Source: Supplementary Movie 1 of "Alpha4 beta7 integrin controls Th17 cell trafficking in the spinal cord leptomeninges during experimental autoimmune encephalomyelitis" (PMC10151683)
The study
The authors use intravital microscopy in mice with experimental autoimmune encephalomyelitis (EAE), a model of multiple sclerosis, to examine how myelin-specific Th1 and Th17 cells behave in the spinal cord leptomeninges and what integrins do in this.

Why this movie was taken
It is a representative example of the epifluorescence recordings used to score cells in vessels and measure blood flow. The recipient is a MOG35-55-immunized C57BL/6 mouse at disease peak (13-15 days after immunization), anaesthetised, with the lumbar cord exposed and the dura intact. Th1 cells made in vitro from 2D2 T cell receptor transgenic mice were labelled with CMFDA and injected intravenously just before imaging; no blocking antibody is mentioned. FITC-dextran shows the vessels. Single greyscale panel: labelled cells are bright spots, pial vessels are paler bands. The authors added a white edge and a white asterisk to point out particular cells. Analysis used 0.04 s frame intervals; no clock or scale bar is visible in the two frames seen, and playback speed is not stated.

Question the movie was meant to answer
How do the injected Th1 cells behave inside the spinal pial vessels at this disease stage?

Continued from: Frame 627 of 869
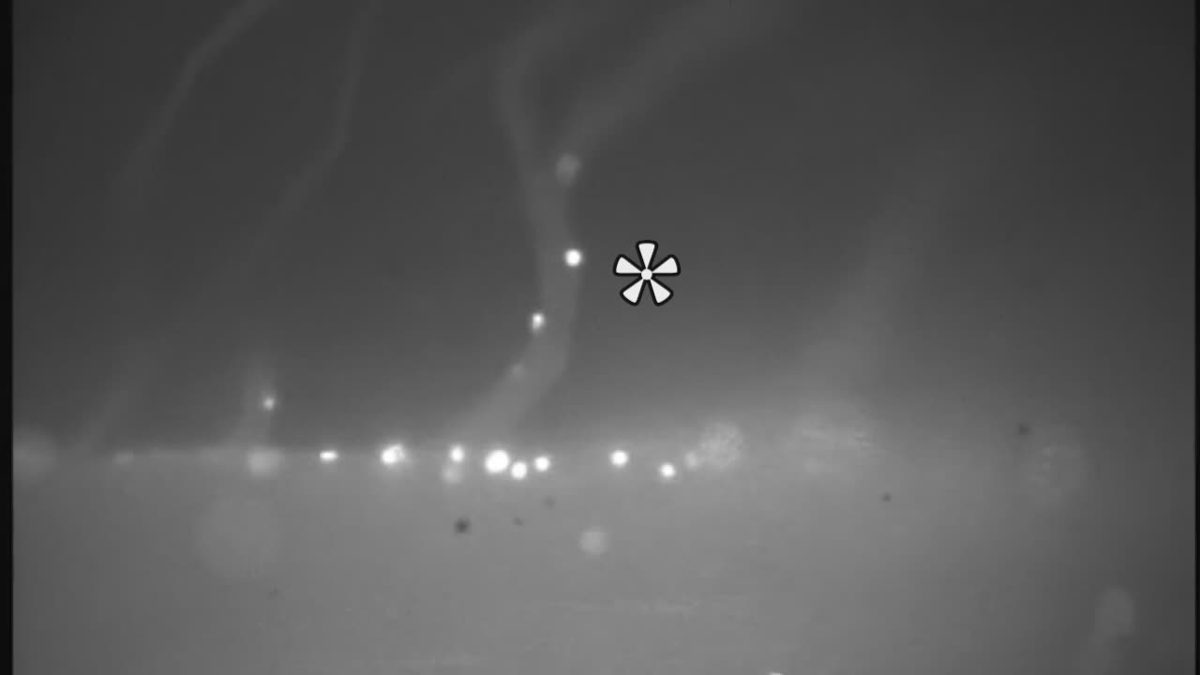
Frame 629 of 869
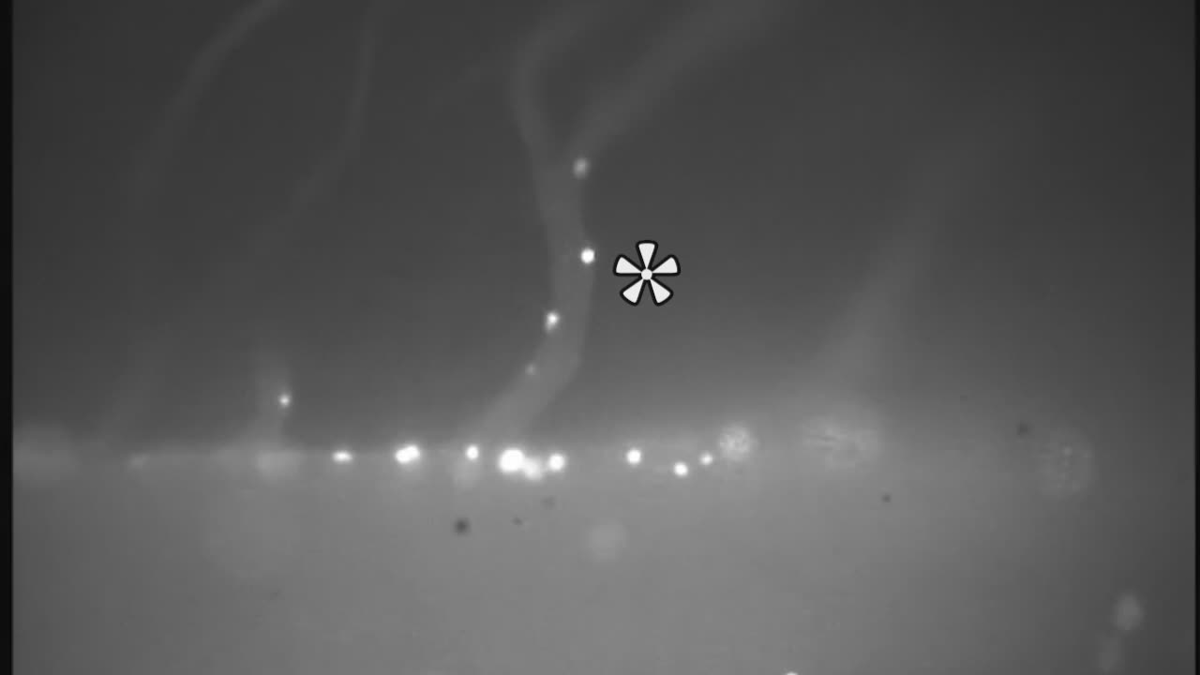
The Th1 cells stay with their vessel walls through a brief tissue jolt, with no visible slip or release. Within about 0.04 s the asterisk and arrow cells, the margin cells and the vessels all shift sideways together by about a cell diameter, then nearly settle, which fits breathing rather than adhesion or blood flow. Wall and cells keep their spacing, but about 0.08 s is too short to separate arrest from slow rolling: the feeding-branch cell, at its earlier pace of about a diameter per second, would barely have moved.

That cell sharpens while one in the margin cluster blurs, so they probably sit at different depths and the tissue has also moved through focus. The cell that had just jumped ahead of the overlapping pair keeps its place relative to its neighbours, so the wall still brakes it.

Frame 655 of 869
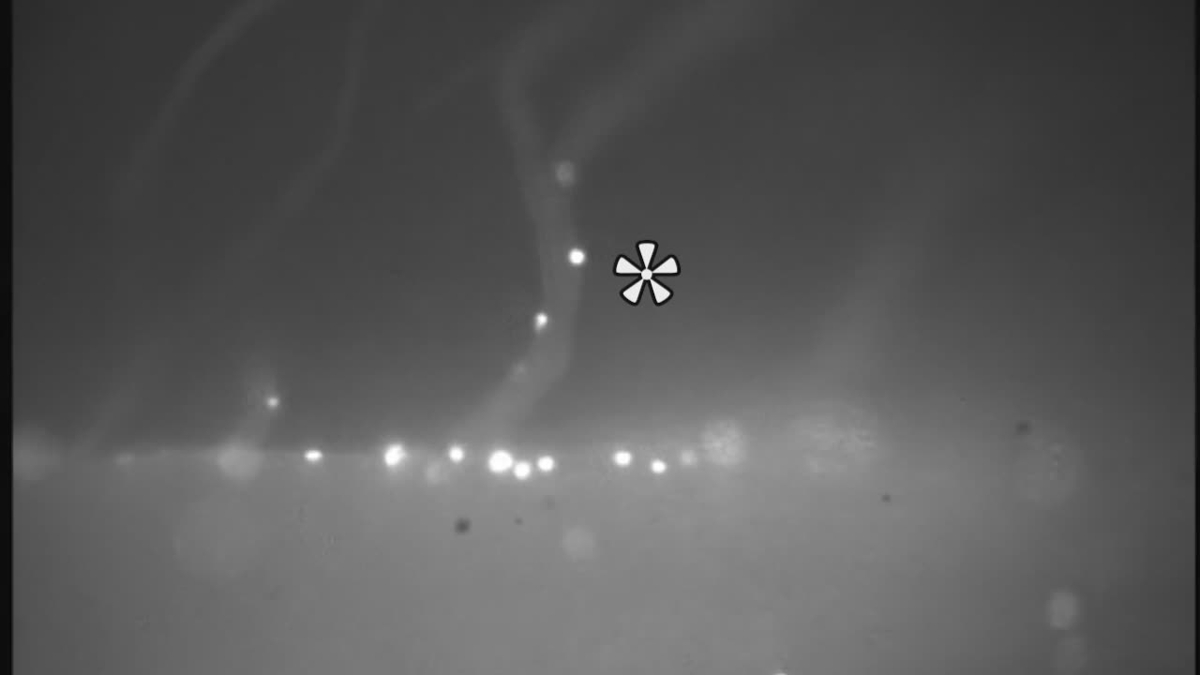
The Th1 cells are again releasing singly while their neighbours hold. At the broad vessel's margin, the leading cell, which had jumped ahead of the overlapping pair, moves about a diameter downstream relative to the asterisk cell, roughly half of that within 0.2 s, then slows almost to a stop. A second short run after its recapture marks it as a stop-and-go roller. The clustered cells behind it keep their spacing, while two small cells farther upstream creep up to a diameter more evenly. Since flow in this vessel acts on them all, differing bond strength probably sets who moves, though local shear could differ.

In the feeding branch, the Th1 cell gains only about half a diameter in 1 s, roughly half its earlier pace, so the endothelium is probably braking it harder. The arrow and asterisk cells stay put relative to each other. Farther into the broad vessel, a blurred cell rolls on about two of its diameters, roughly twice as far as the one behind.

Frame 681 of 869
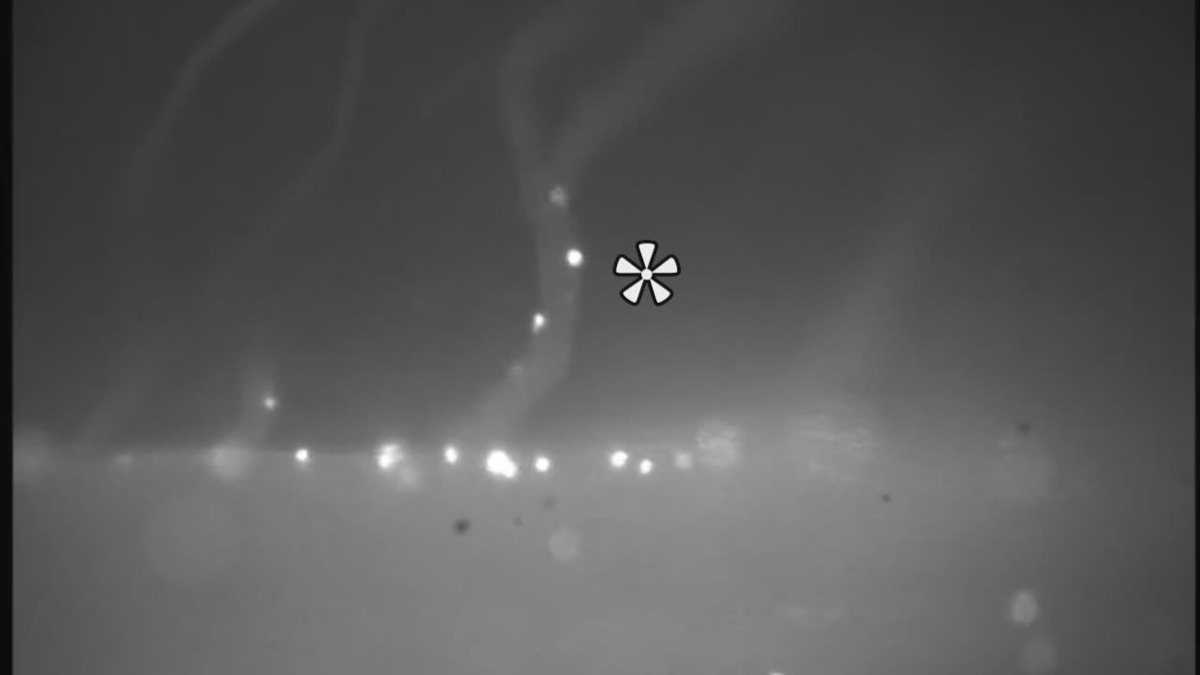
The endothelium's brake on the feeding-branch Th1 cell is letting up. This cell gains only about a quarter of a diameter on the asterisk cell in the first half second, then more than a full diameter in the next, most of it in a burst. The stronger braking I inferred was therefore a passing slow phase of uneven rolling, probably set by how many bonds hold at a given moment. It is now closer to the asterisk cell, which keeps its spacing from the arrow cell, so neither shows any slip.

At the broad vessel's margin, the leading cell, nearly stopped before, creeps on by about half a diameter at a steady pace. Farther upstream, one small cell drifts away from its held neighbour, mostly late. In the central cluster, another ends up overlapping the largest bright cell, though defocus hides when it moved. A blurred cell just inside the margin shifts more than a diameter, so it too is rolling. Streaks farther in show blood still carrying unbraked cells past them.

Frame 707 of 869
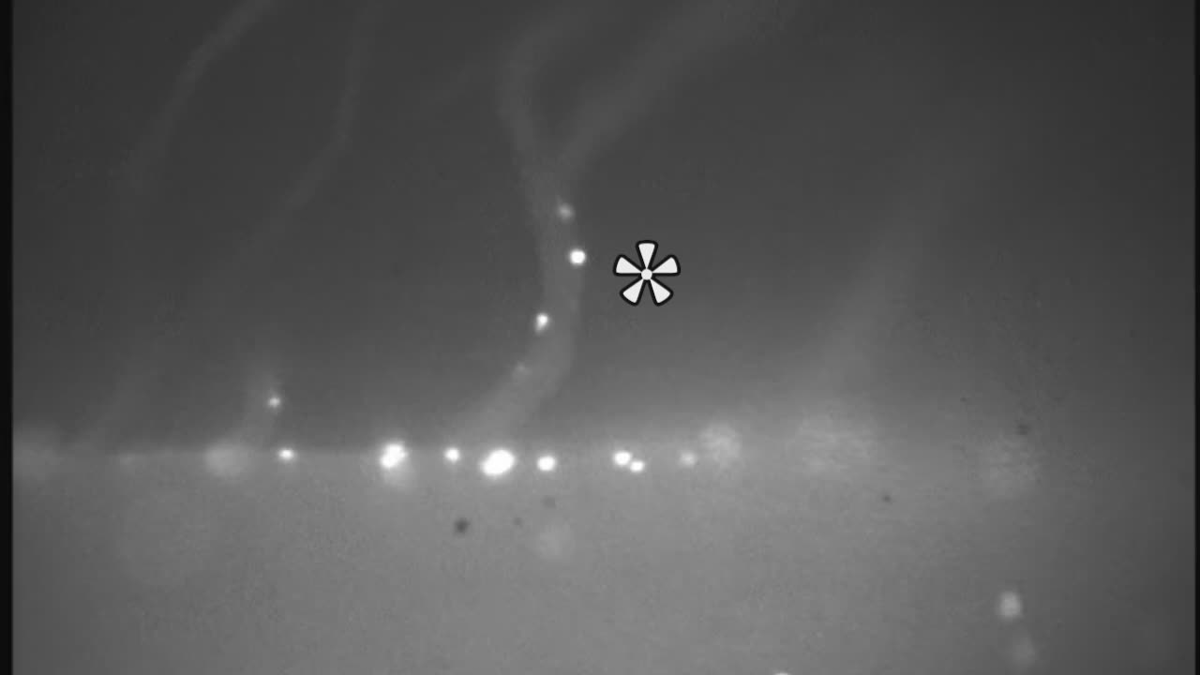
The Th1 cell in the feeding branch is again rolling in a brake-and-release pattern: it gains only about a quarter of a diameter on the asterisk cell in the first half second, then almost a full diameter in the next. The slow phase repeats, which fits clusters of bonds holding and failing in turn rather than steadily firming adhesion. The asterisk and arrow cells ahead keep their spacing, so both stay held.

At the broad vessel's margin, the leading cell rolls on by more than a diameter, then nearly stops, while a small upstream cell closes steadily until it almost touches its held neighbour. In the central cluster, the bulge on the largest bright cell shifts from its upstream to its downstream side, mostly in the last 0.4 s. The overlapping cell has probably slipped past along the lumen side, so held cells need not block those behind, though the pair could instead be turning. Nearby cells do not move.

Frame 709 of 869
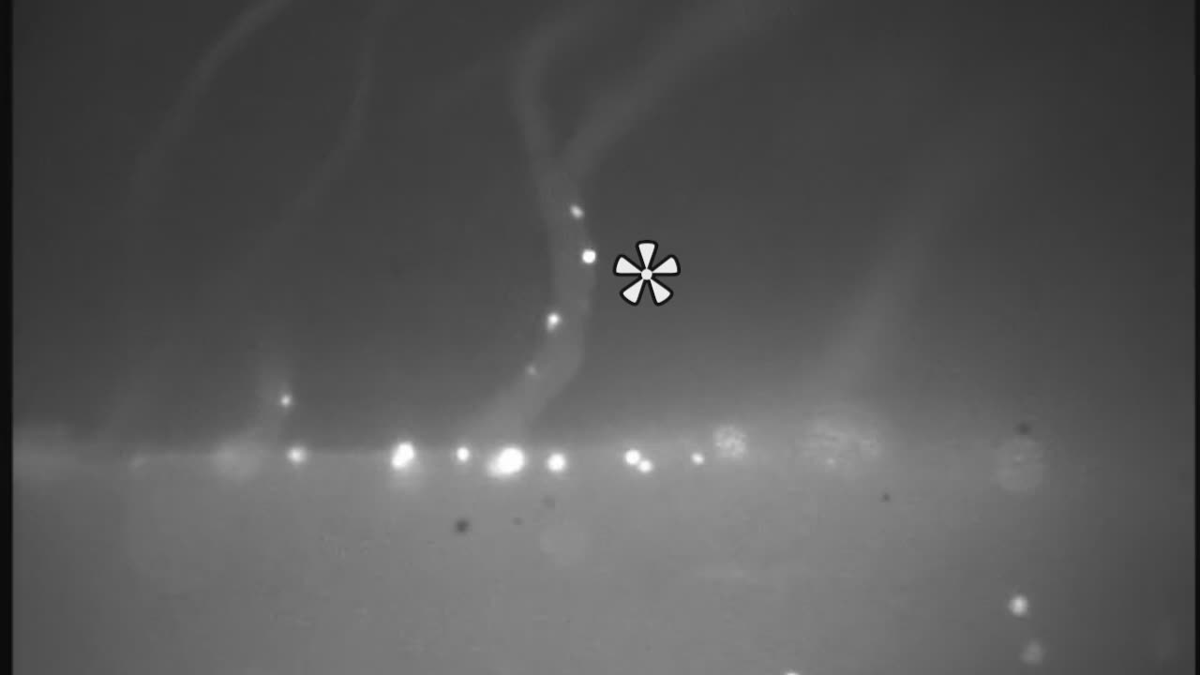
Breathing carries the Th1 cells and their vessels sideways together by a little under a cell diameter within about 0.04 s, and no cell visibly slips or lets go, as in the earlier jolt. The feeding-branch, asterisk and arrow cells keep their spacing, and the margin cells hold theirs to within a small fraction of a diameter. Adhesion therefore survives the movement, but about 0.08 s is too short to tell arrest from slow rolling.

The tissue also passes through focus: the feeding-branch cell sharpens while several margin cells broaden, so these cells sit at different depths. In the central cluster, the bulge on the largest bright cell dims and spreads while the main body stays bright. That difference slightly favours my reading of two overlapping cells at different depths over a single cell or pair simply turning, but it cannot show that one slipped past on the lumen side.

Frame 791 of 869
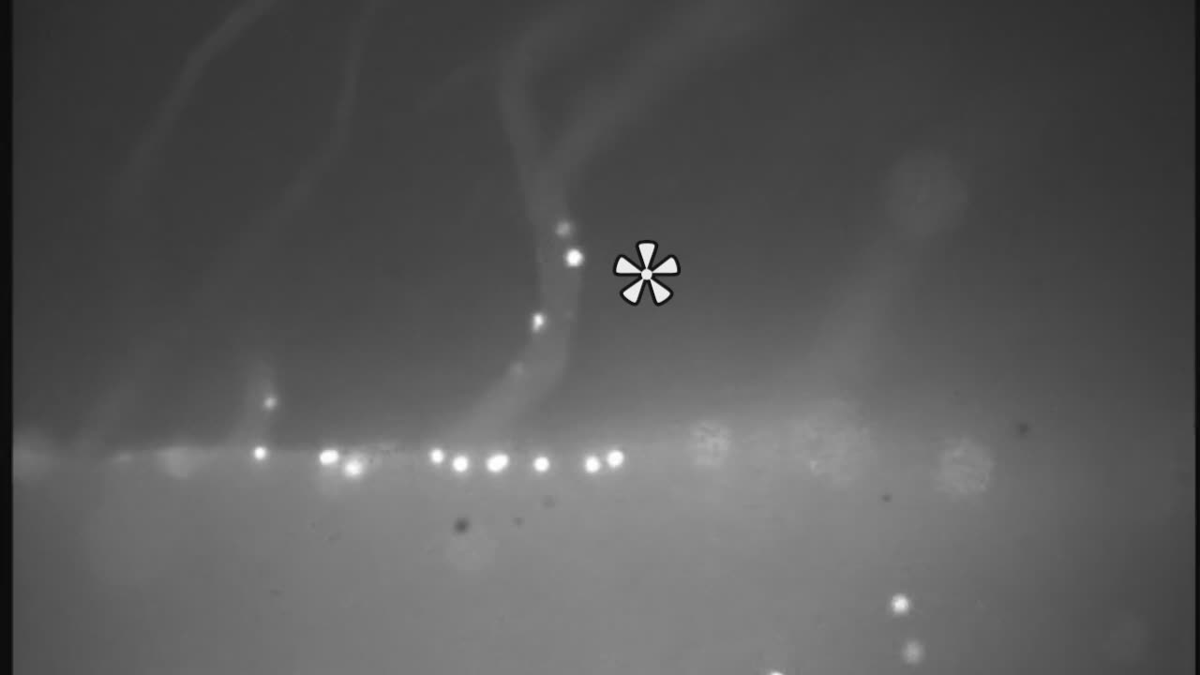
The endothelium is holding some Th1 cells while letting others roll past them. At the broad vessel's margin, the overlapping pair that had long held lets go: its two cells leave about 0.6 s apart, travel roughly two diameters and stop together downstream. The largest bright cell proves to be several overlapping cells: a blurred one leaves first, passes the next held cell on its lumen side and pulls ahead, then a second emerges and creeps more than a diameter downstream. Upstream, a small cell likewise draws level with its held neighbour and passes it. This settles my doubt about turning: held cells need not block those behind, so bond strength or local ligand probably decides who stays.

The feeding-branch cell gains only about a diameter in 3.3 s, well below its earlier pace, and nears the asterisk cell; the arrow and asterisk cells keep their spacing. Farther into the broad vessel, two rollers cover about seven diameters each but speed up at different moments. In another branch, a deep, defocused cell appears within about 0.2 s and then stays more than 1 s, probably a fresh capture.

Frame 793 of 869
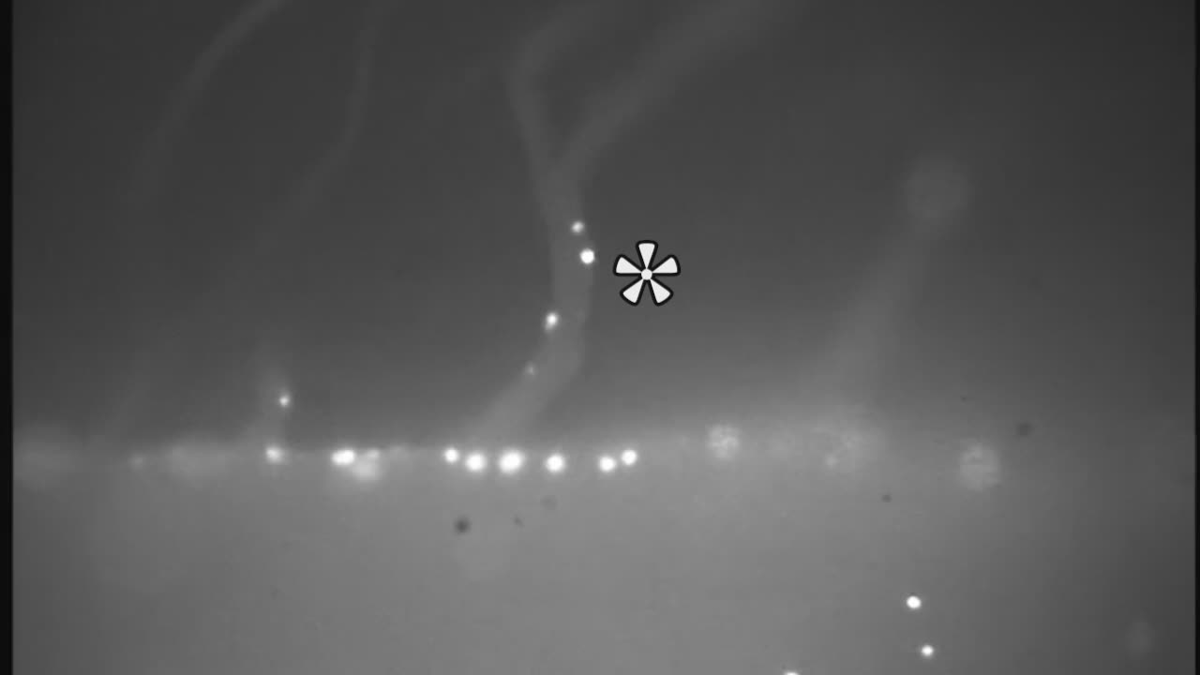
Breathing again carries the inflamed vessels and their adherent Th1 cells sideways together, by a little under a cell diameter within about 0.04 s, and no cell visibly slips or lets go. The same excursion and return have recurred about every 1.1 s since the start, an ordinary breathing rate of roughly 56 per minute for an anaesthetised mouse if frames are 0.04 s apart. The feeding-branch, asterisk and arrow cells keep their spacing, as do the margin cells and the two rollers farther into the broad vessel; 0.08 s is too short for slow rolling to show.

The feeding-branch cell and those rollers sharpen while several margin cells broaden, so they lie at different depths. Near the upstream end of the leading group at the margin, one bright cell spreads into a dim haze and a small spot becomes distinct beside it, possibly another cell at a different depth. The arrow cell keeps a faint downstream tail through the focus change, so defocus alone probably does not explain its uneven shape.

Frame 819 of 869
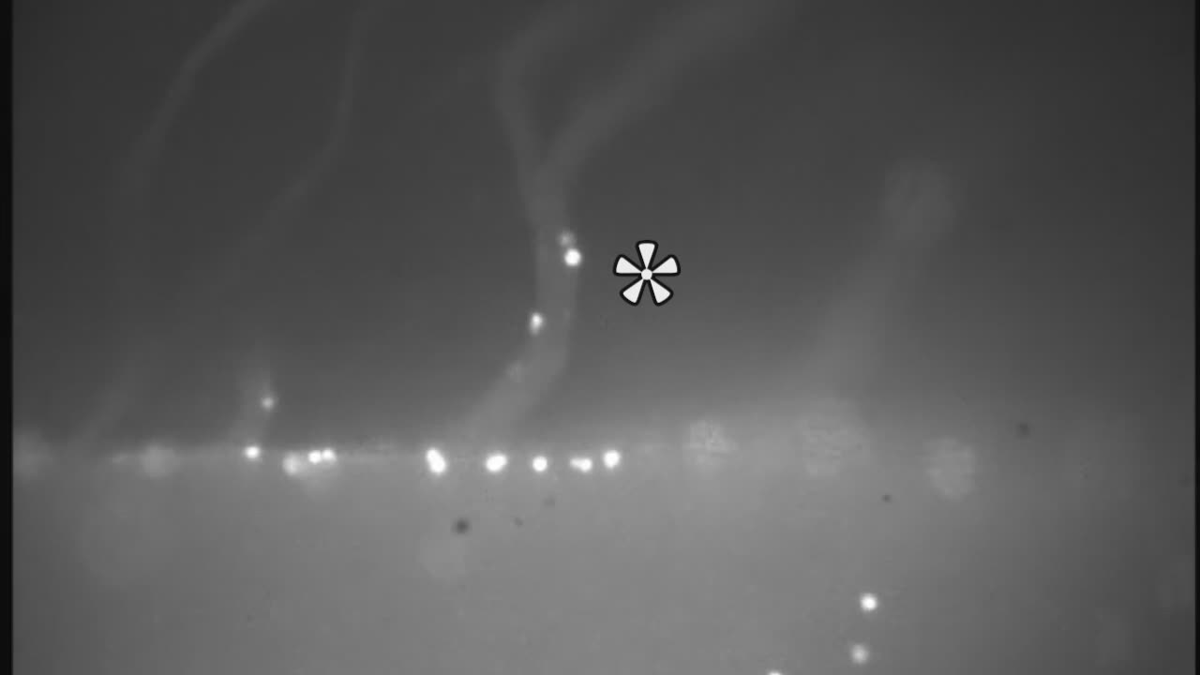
The endothelium is again braking and releasing Th1 cells one at a time. The feeding-branch cell gains only about a fifth of a diameter in the first half second, then about three-quarters in the next, until its edge meets the asterisk cell's. The asterisk and arrow cells keep their spacing, so this first contact does not dislodge the held cell.

At the broad vessel's margin, one large bright cell creeps, then hops almost a diameter within the last 0.16 s and meets a smaller cell ahead, while the two cells behind it hold. In the group farthest downstream, a blurred cell slides past a brighter pair on its lumen side, another sign that wall-held cells need not block rollers.

Farther in, one roller speeds up midway and overtakes another, which slows near the end. Such contrast between neighbours under the same supply of blood probably reflects differing bond numbers, though depth and local shear could contribute.

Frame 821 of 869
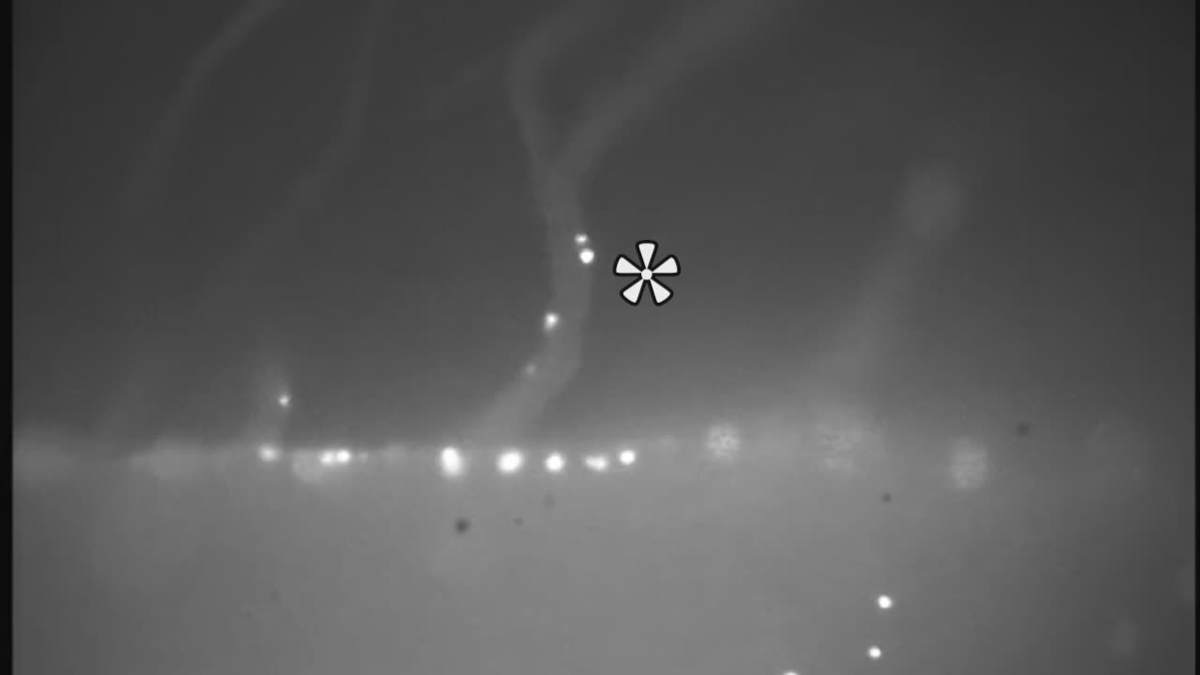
Another breath carries the inflamed vessels and their Th1 cells sideways together by about a cell diameter, nearly all within 0.04 s, and no cell visibly slips or lets go. The arrow, asterisk and margin cells keep their spacing, as do the two rollers farther in; 0.08 s is too short for slow rolling to show. This jolt follows the last by about 1.1 s, the regular breathing interval, so cells held here withstand such movement roughly once a second.

As the tissue passes through focus, the feeding-branch cell sharpens and a narrow gap appears between it and the asterisk cell. Blur probably exaggerated the contact I described, so whether a collision can dislodge the held cell remains untested. The faint cell farther down this branch also sharpens while margin cells broaden, again placing them at different depths.

